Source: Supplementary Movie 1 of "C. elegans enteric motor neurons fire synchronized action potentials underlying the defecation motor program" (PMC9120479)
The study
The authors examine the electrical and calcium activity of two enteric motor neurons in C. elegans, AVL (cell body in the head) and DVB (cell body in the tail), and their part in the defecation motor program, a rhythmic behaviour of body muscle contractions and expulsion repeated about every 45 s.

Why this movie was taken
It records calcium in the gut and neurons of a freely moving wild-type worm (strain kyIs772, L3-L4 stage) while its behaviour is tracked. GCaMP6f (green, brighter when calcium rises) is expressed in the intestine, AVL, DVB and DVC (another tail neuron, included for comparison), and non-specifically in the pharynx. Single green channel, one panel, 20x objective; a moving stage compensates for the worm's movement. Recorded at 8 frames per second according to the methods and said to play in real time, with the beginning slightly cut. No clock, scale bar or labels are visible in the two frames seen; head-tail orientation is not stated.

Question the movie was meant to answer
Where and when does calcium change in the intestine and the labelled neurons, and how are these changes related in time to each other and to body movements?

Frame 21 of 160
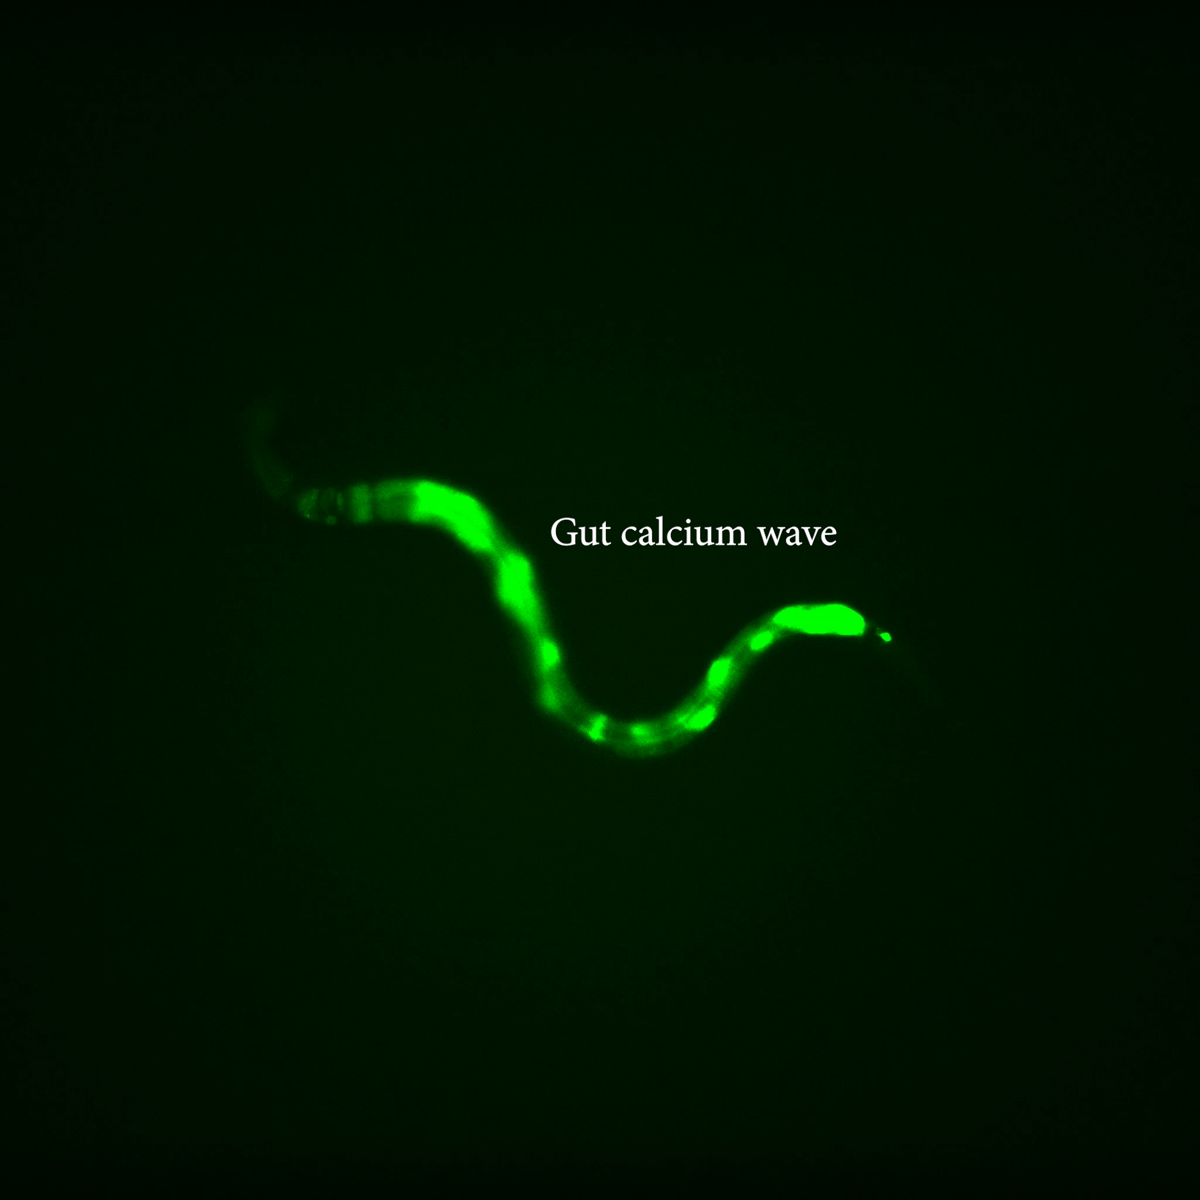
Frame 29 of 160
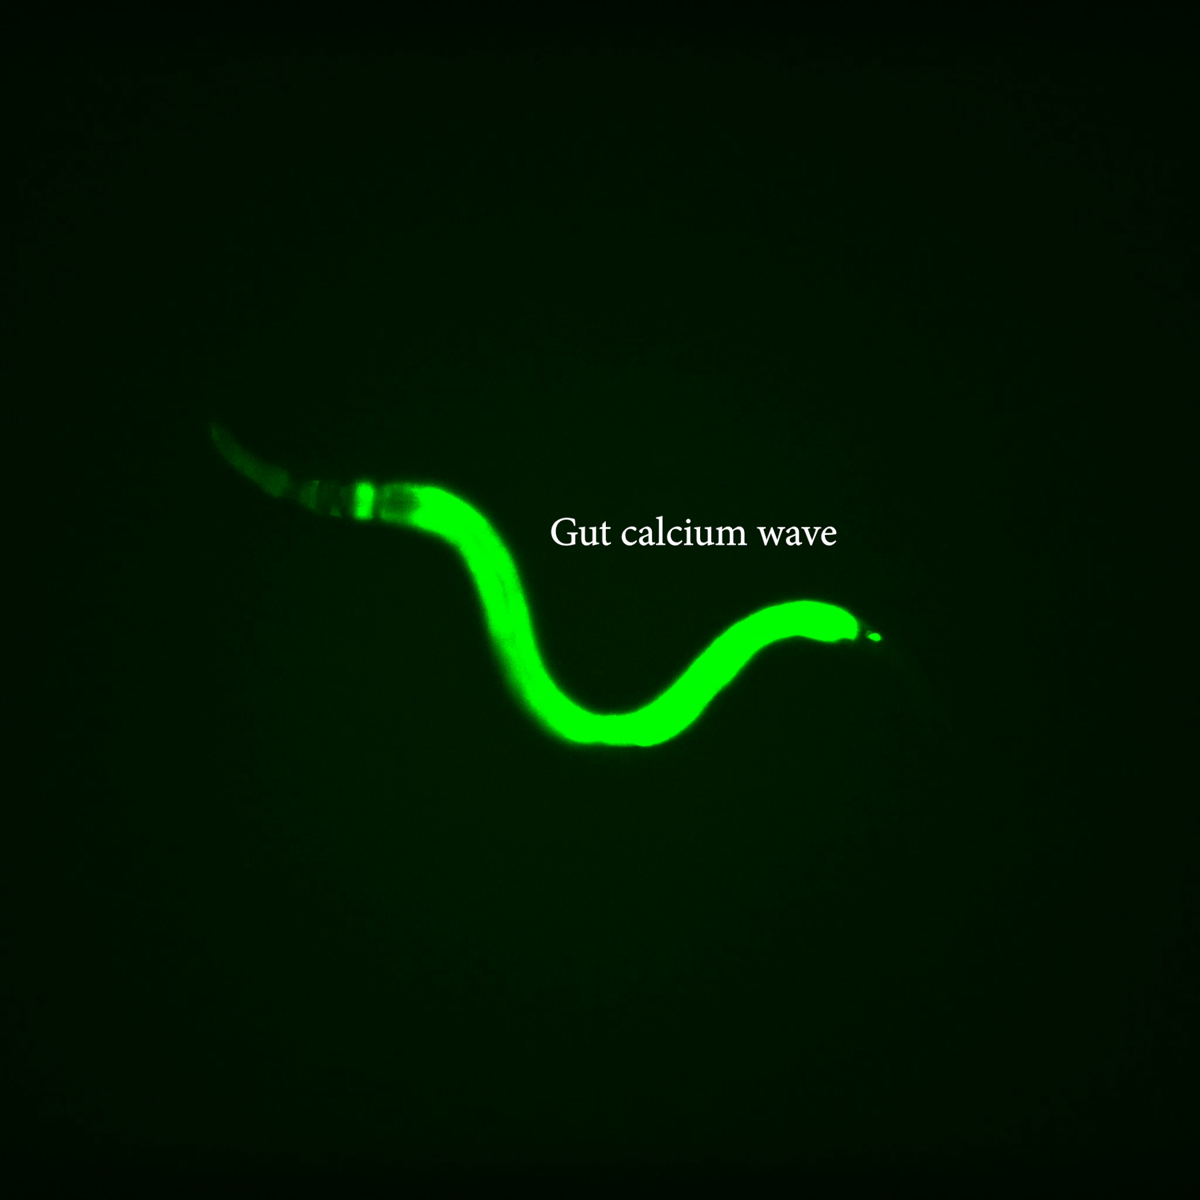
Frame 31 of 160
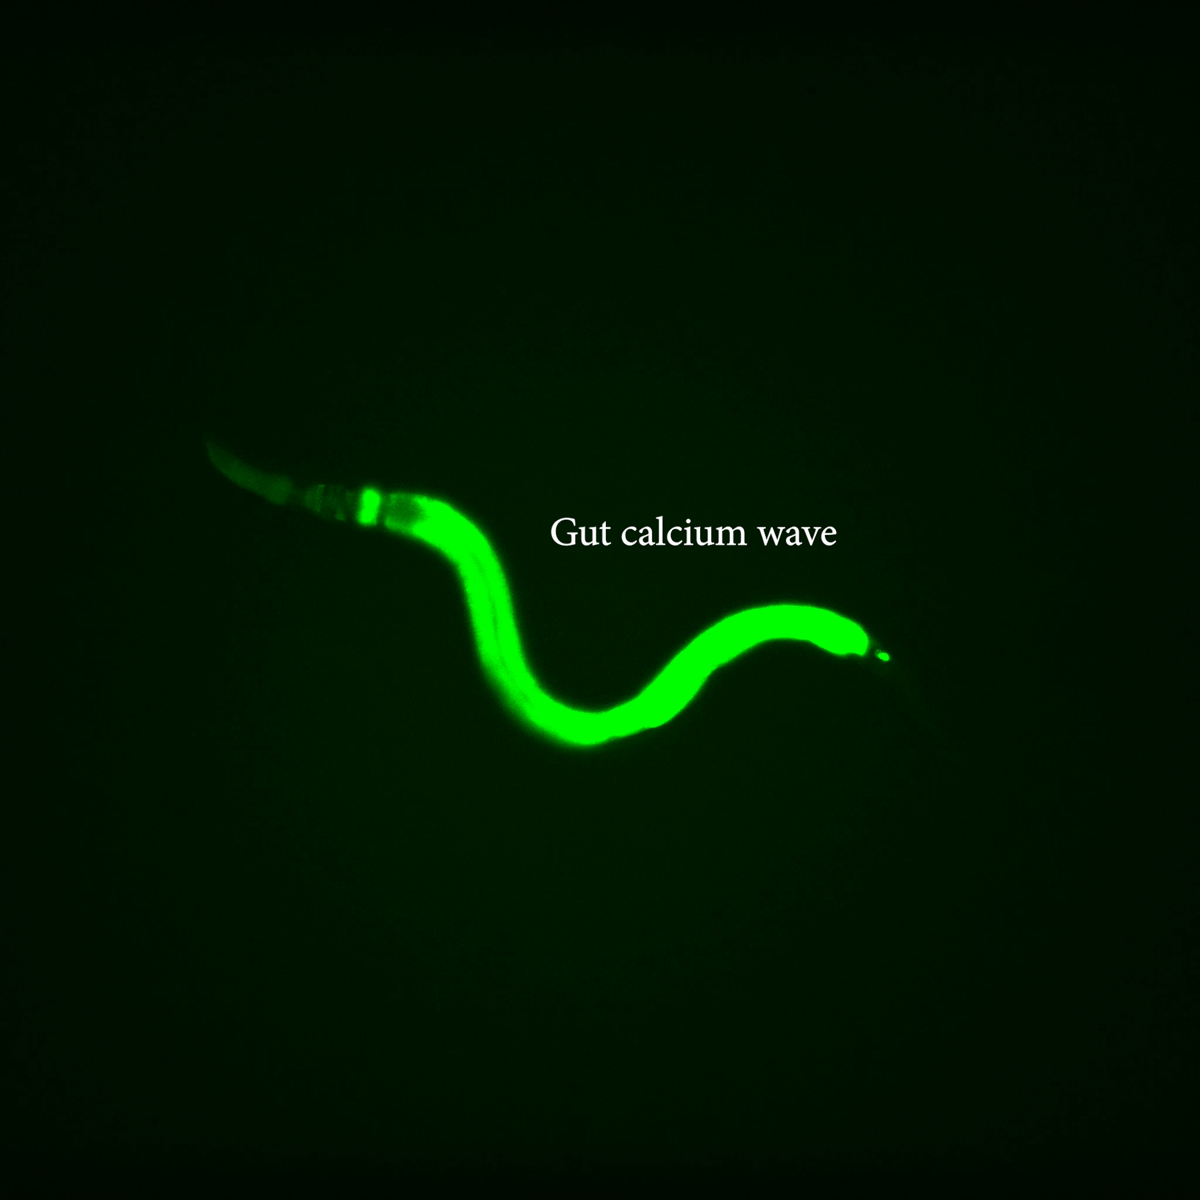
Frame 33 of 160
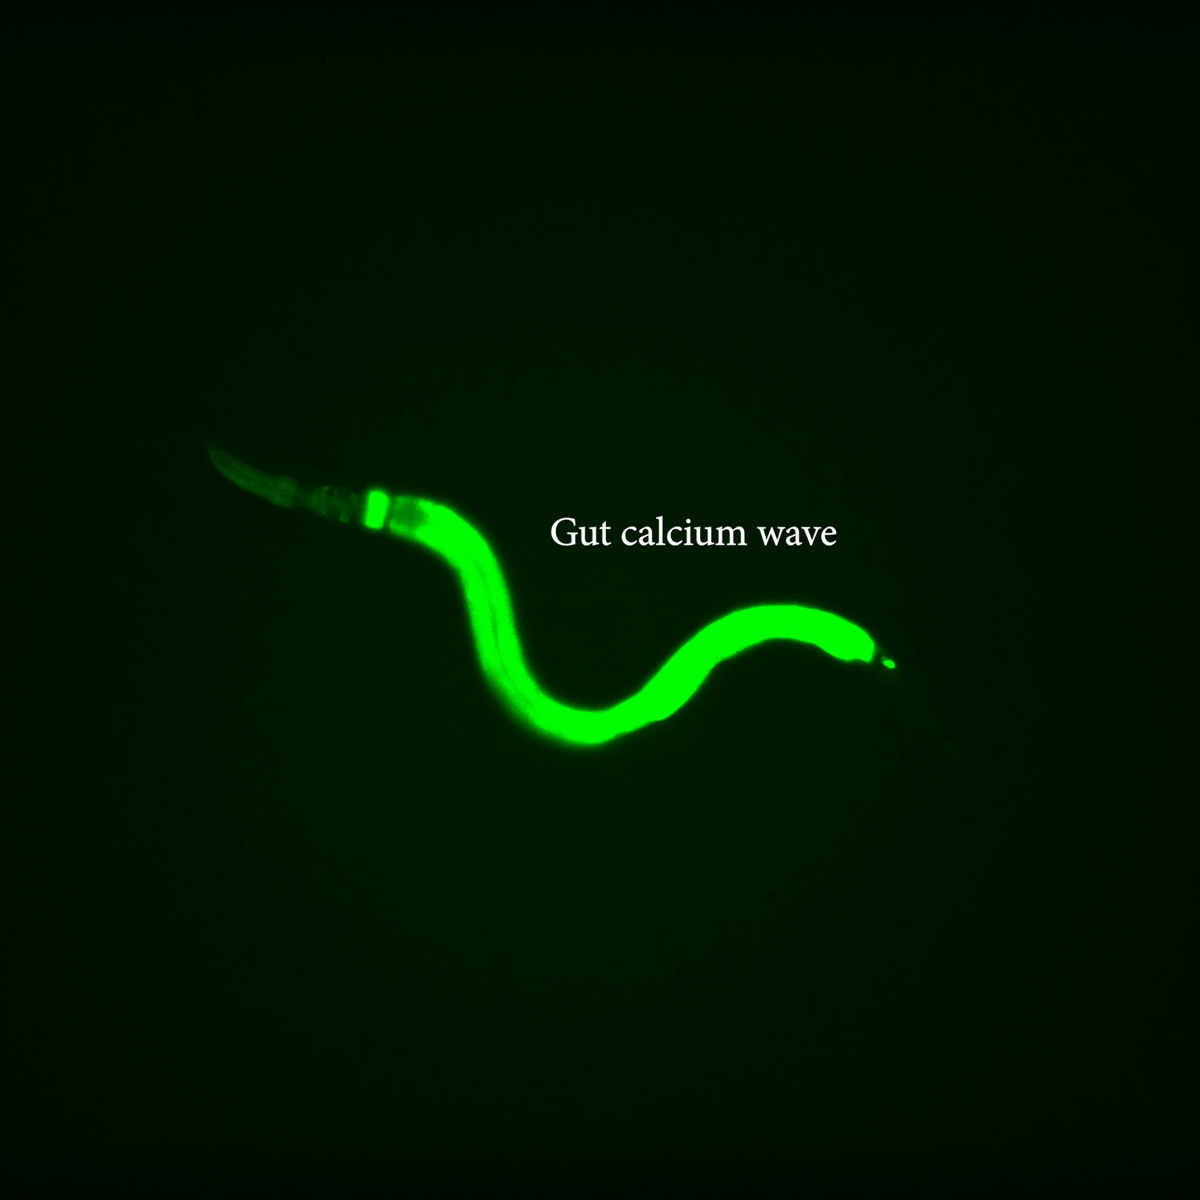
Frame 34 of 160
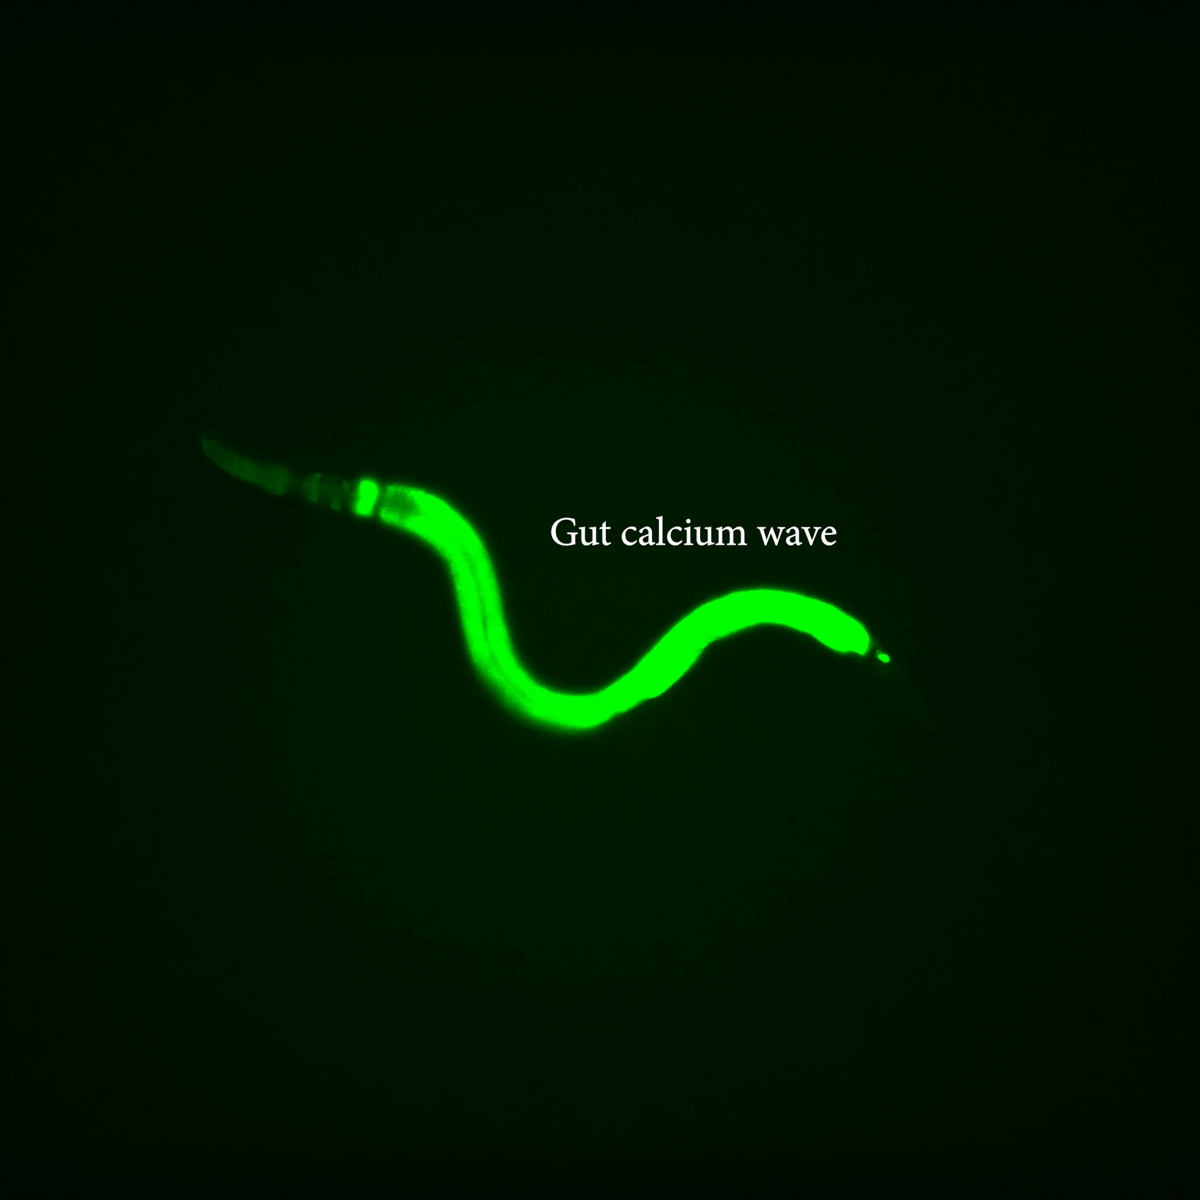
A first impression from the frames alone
The first gut ring runs on a calcium schedule of its own, separate from the defecation wave. Seen: the ring is very bright before the wave, falls nearly to the level of its neighbours (frames 10-14), flashes (19), falls again as the rest of the gut rises (21-23), brightens again as the main gut saturates (28-33), stays bright long after the main gut has recovered, dips near frame 83 and fades at the end (154-159). The reporter can therefore be low while the main gut is recruited and high while it rests, so expression alone cannot explain the ring. Other work treats the gut as a coupled oscillator firing about every 45 s; a ring with sustained high states and sub-second to second drops would be a distinct behaviour. Inference: the ring may be weakly coupled to the rest, or driven by the pharynx or by food entry. The head also looks dim or blurred in several low phases, so focus or body roll is a real confound.

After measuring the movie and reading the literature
First gut ring may light up with feeding
In one crawling worm, the first ring of gut cells brightens and dims apart from the slow defecation wave and roughly in step with the front of the feeding organ, but with one colour and only one clean example the cause is unproven.

The worm's gut fires a calcium wave about every 45 s to drive defecation. In this movie the first gut ring, just behind the pharynx, does not follow that wave. I straightened each frame and aligned it on the terminal bulb. The ring starts at the display limit, fades to about a quarter by frame 15, jumps back within one 0.125 s step, fades again in frames 19-25 while the gut behind it ignites, returns at 26, stays at the limit long after the main gut has recovered, and fades at the end. So the observation is confirmed: three deep drops in one ring of one worm. The long bright state is clipped and may not be steady.

Before the cause, what is missing: a red reference, a view of the pumps, and any manipulation. Nothing here proves calcium or mechanism.

Optics can be weighed. The bulb keeps its fine texture when the ring is dim, and the front pharynx dims 3.4-fold while widening 13%. Yet ring edges soften slightly, and three of the four sharp front-head brightenings coincide with image jumps. Only one, 25 to 26, is clean: pharynx and ring surge while the bulb barely changes.

The interpretation is partly supported. The ring is separate from the defecation wave, but "a schedule of its own" is not shown, because it tracks the front pharynx. All four pharyngeal rises have a ring rise, one very small. Over 30 unclipped steps the correlation is 0.66, and 0.60 after removing bulb and isthmus changes. In the clipped plateau the ring's saturated area follows the pharynx in three of three stretches (0.74-0.89), while the mid-gut does not. Against this, step signs agree with the bulb as often as with the pharynx, the isthmus also brightens at 25 to 26, and a 3.3 Hz pharyngeal peak I had taken for pumping is not significant (p 0.14). Direct coupling, food entry and a common neural drive remain equal.

The second movie shows no deep drops (0 of 1), only a modest ratio rise in the wave; its ring is bright in red too, so expression explains why the ring is conspicuous. The paper shows the bright ring in Fig. 5 and an anterior band varying between waves in Figs 6, S5 and S6, without comment found; Fig. S4 covers body timing only.

Nearest paper opened is the source itself; another describes int1 as molecularly distinct. New is only the ring's fast changes and their match to the pharynx. To decide: ratiometric imaging at 30 frames per second or more with the grinder in view, on and off food. Reference dips matching the ring, or transients that ignore pumps, would refute it.

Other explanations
1) Head tilt, focus or roll (about 0.25): for: corpus, isthmus, ring and, weakly, bulb move together; edges soften; 3 of 4 brightenings fall on image jumps. Against: bulb texture stays sharp; 25 to 26 leaves the bulb unchanged; size of ring change does not significantly follow head displacement (rho 0.24, p 0.21) or bend change (0.32, p 0.08). 2) Autonomous, weakly coupled int1 oscillator, the first reader's idea (about 0.2): for: independent of the main wave. Against: zero-lag match with the corpus. 3) Common neural or behavioural drive to pharynx and ring: equal to direct coupling on this evidence. 4) pH effect on GCaMP: not excluded. 5) Expression alone: explains why the ring is conspicuous (bright in red in movie 2) but not a 3.5-fold change in 0.125 s. 6) Glow: ring and corpus are separated by a dimmer bulb, but glow does contaminate the segment just behind the ring. 7) Repeats, splices, display scaling: repeats are regular and background constant; clipping only exaggerates.

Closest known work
Nearest opened: PMC9120479 (source): plots anterior fluctuations in ratio maps; new here is resolving the ring in movie 1 and comparing it with the pharynx. PMC13675006 (opened by keyword): int1 is a distinct anterior ring of four cells; no calcium passage among the hits. PMC9374441 and PMC4657007 (opened by keyword): the intestinal wave and defecation clock; passages returned do not treat a separate ring. PMC5356515 (abstract only): fast and prolonged calcium patterns in pharynx muscle; gut not mentioned in the part seen. Title-and-abstract searches found no paper on pharynx-linked calcium in int1; full-text or paywalled reports may exist.

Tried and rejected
Pump rhythm: I first read the corpus's 3.3 Hz peak as pumping; it fails a permutation test (p 0.14), so it is dropped as evidence. The segment behind the ring shows a similar peak (p 0.03) but is contaminated by ring glow. Sign agreement does not separate corpus from bulb (26 against 27 of 30). End-phase step correlation is weak (0.39). Lag: none resolved at 0.125 s. Raw whole-movie correlation with bulb brightness (0.71) is partly AVL. Focus as full cause: unlikely, not excluded. Movie 2: no deep drops.

